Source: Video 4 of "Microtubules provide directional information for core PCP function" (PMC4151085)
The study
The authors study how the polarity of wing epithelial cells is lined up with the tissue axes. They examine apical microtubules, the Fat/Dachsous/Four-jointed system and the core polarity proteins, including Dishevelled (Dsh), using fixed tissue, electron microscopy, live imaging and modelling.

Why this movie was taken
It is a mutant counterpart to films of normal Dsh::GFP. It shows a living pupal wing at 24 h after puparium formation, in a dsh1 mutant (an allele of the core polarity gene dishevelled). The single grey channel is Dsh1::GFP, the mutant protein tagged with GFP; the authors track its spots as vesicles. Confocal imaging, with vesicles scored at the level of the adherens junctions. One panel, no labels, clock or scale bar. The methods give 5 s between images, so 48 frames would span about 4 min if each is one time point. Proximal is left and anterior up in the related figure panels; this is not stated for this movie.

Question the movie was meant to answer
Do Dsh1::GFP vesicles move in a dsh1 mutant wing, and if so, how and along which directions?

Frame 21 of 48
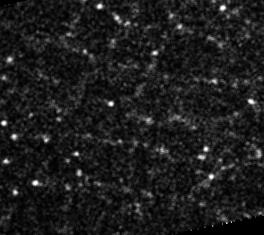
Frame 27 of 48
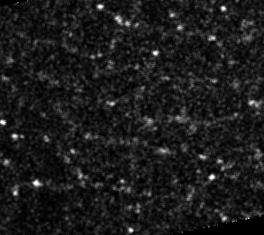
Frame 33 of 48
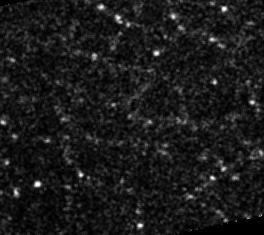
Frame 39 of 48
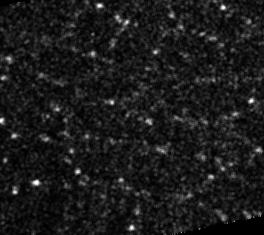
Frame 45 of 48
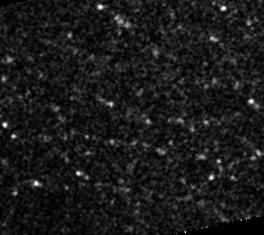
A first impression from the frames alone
One punctum goes out distally, parks, and returns to where it began. Frames: a bright, isolated punctum moves distally in frames 25 to 29, creeps and parks to about 36, then moves the opposite way from 37 to 41 and ends near its starting position. Its isolation makes identity safer here than for most puncta, and its displacement greatly exceeds the tissue drift. Inference: the vesicle may switch between opposed motors, change to a microtubule of opposite polarity, or be attached to a stretchable tether. The long pause before a gradual return argues against simple elastic recoil. Such a trip gives distal steps without net delivery, which matters for counts of directional bias.

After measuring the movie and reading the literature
A Dsh1 vesicle goes out and comes back
In a film of a living mutant fly wing, one bright spot of the polarity protein Dishevelled travelled along the wing, sat still for about half a minute, and then travelled back to within a few pixels of its starting place, so it made a real trip with almost no net progress.

What cannot be tested comes first. The movie has no microtubule, motor or membrane marker, and it is the only dsh1 film. Cause, recurrence and mutant specificity are therefore all open, and the claim covers one vesicle.

That vesicle does make the trip. Near the lower margin a bright Dsh1::GFP punctum moved 12.3 px toward image right in frames 26-30, stayed within a few pixels until frame 36, and moved 12.8 px back by frame 42, about 2 px from home. The reader's frames are right to within one. Still landmarks varied by at most 1.5 px, and a spot 15 px away made no such trip. The order in time is far smoother than in random orderings of the same positions, p about 0.00005.

Several measurements go against a stronger reading. My automated search found 1 round trip of 8 px or more in 105 tracks, but shuffled frames give 0.60 on average, and in the normal movies real counts are no higher than shuffled ones. The event is real because it is bright and ordered, not because the count is unusual, and nothing shows that reversal is commoner in dsh1. The two candidates in normal wings are weak. The punctum loses nearly half its signal at frame 40 while the field dims 3%, so a change of focus, fission, or less likely a swap of vesicles happened. A fainter earlier run on the same path failed its shuffle test.

On mechanism, ordinary bidirectional transport is the best guess. Fixed dsh1 wings keep oriented microtubules. Yet with a scale borrowed from Video 2, speeds near 0.03-0.045 um/s are slow for direct motor runs. Constant speed fits the return better than recoil in frames 36-42, but once the slowing at frame 43 is included the two are nearly equal, so the reader's case against a tether is only partly borne out. The parking place lines up with a faint row of spots that may be a cell boundary, but the line is weak there.

The source paper covers the class: backtracking in normal wings, and Dsh1 vesicles that fail to fuse or show no overall net movement. Fig 4G plots net direction only, taken from first to last point, so such a trip would be scored by its small leftover displacement. This largely answers the worry about inflated distal counts, while hiding the activity. Fig 4 supplement 1 and the modelling file show no dsh1 track.

What is left as new is one measured trajectory, an instance of known behaviour. It suggests counting reversals, not only end points.

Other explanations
(1) Arrival at a cell boundary, failure to fuse, return: about 18%. FOR: parking at x about 138, in line with a row of spots in rows 200-218; Dsh1 vesicles 'frequently fail to fuse'. AGAINST: the line is only about 2 SD in rows 215-222, with equal or higher peaks elsewhere; no membrane marker.
(2) Tether, elastic recoil or a moving microtubule: about 12%. Recoil test: for frames 36-42 constant speed is preferred (AICc 9.0 against 19.1), but including the slowing at 43 the exponential has the lower residual (7.3 against 17.5) and AICc is nearly equal (18.3 against 20.6). Recoil is therefore disfavoured, not excluded; a moving microtubule is untested.
(3) Two vesicles joined into one track: about 8%. FOR: the signal halves at frame 40. AGAINST: smooth positions, no rival peak, little or nothing left at the parking site. Focus change or partial fission explains the dimming equally well.
(4) Tissue deformation, drift, stabilisation: under 2%.
(5) Noise: under 1%, from brightness and time order, not from the excursion count, which is at chance.

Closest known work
Nearest: PMC4151085 (opened, source paper). Same: backtracking (normal wing), no net movement and failure to fuse (dsh1). Left as new: one measured out-park-back trajectory in dsh1, with leg lengths and timing. PMC10662051 (opened, passages): runs, pauses and reversals of vesicles with dynein and kinesin-3; same pattern, but in vitro, known motors, faster. PMC4810745 (opened, passages): Dsh::GFP vesicle direction in distal wing and abdomen; no individual reversal in the passages read. PMC12021295 (not opened): vesicle tracking in Drosophila epithelia. Shimada et al. 2006 (Fz vesicles): not opened, known only through the source paper.

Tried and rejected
Drift or deformation: rejected. Noise: rejected by brightness and order. Excess of round trips by automated count: came out against, 1/105, 2/109 and 4/95 tracks at 6 px or more in Videos 4, 2, 3 against shuffled means 2.7, 5.8, 4.9; no claim about frequency or dsh1 specificity is kept. Repeated shuttling from frame 3: inconclusive, identity lost at the crop edge in frames 11-22. Second main-movie excursion at (158,149): tracker swap. Cell boundary at the parking place: suggestive only. Elastic recoil: not excluded.

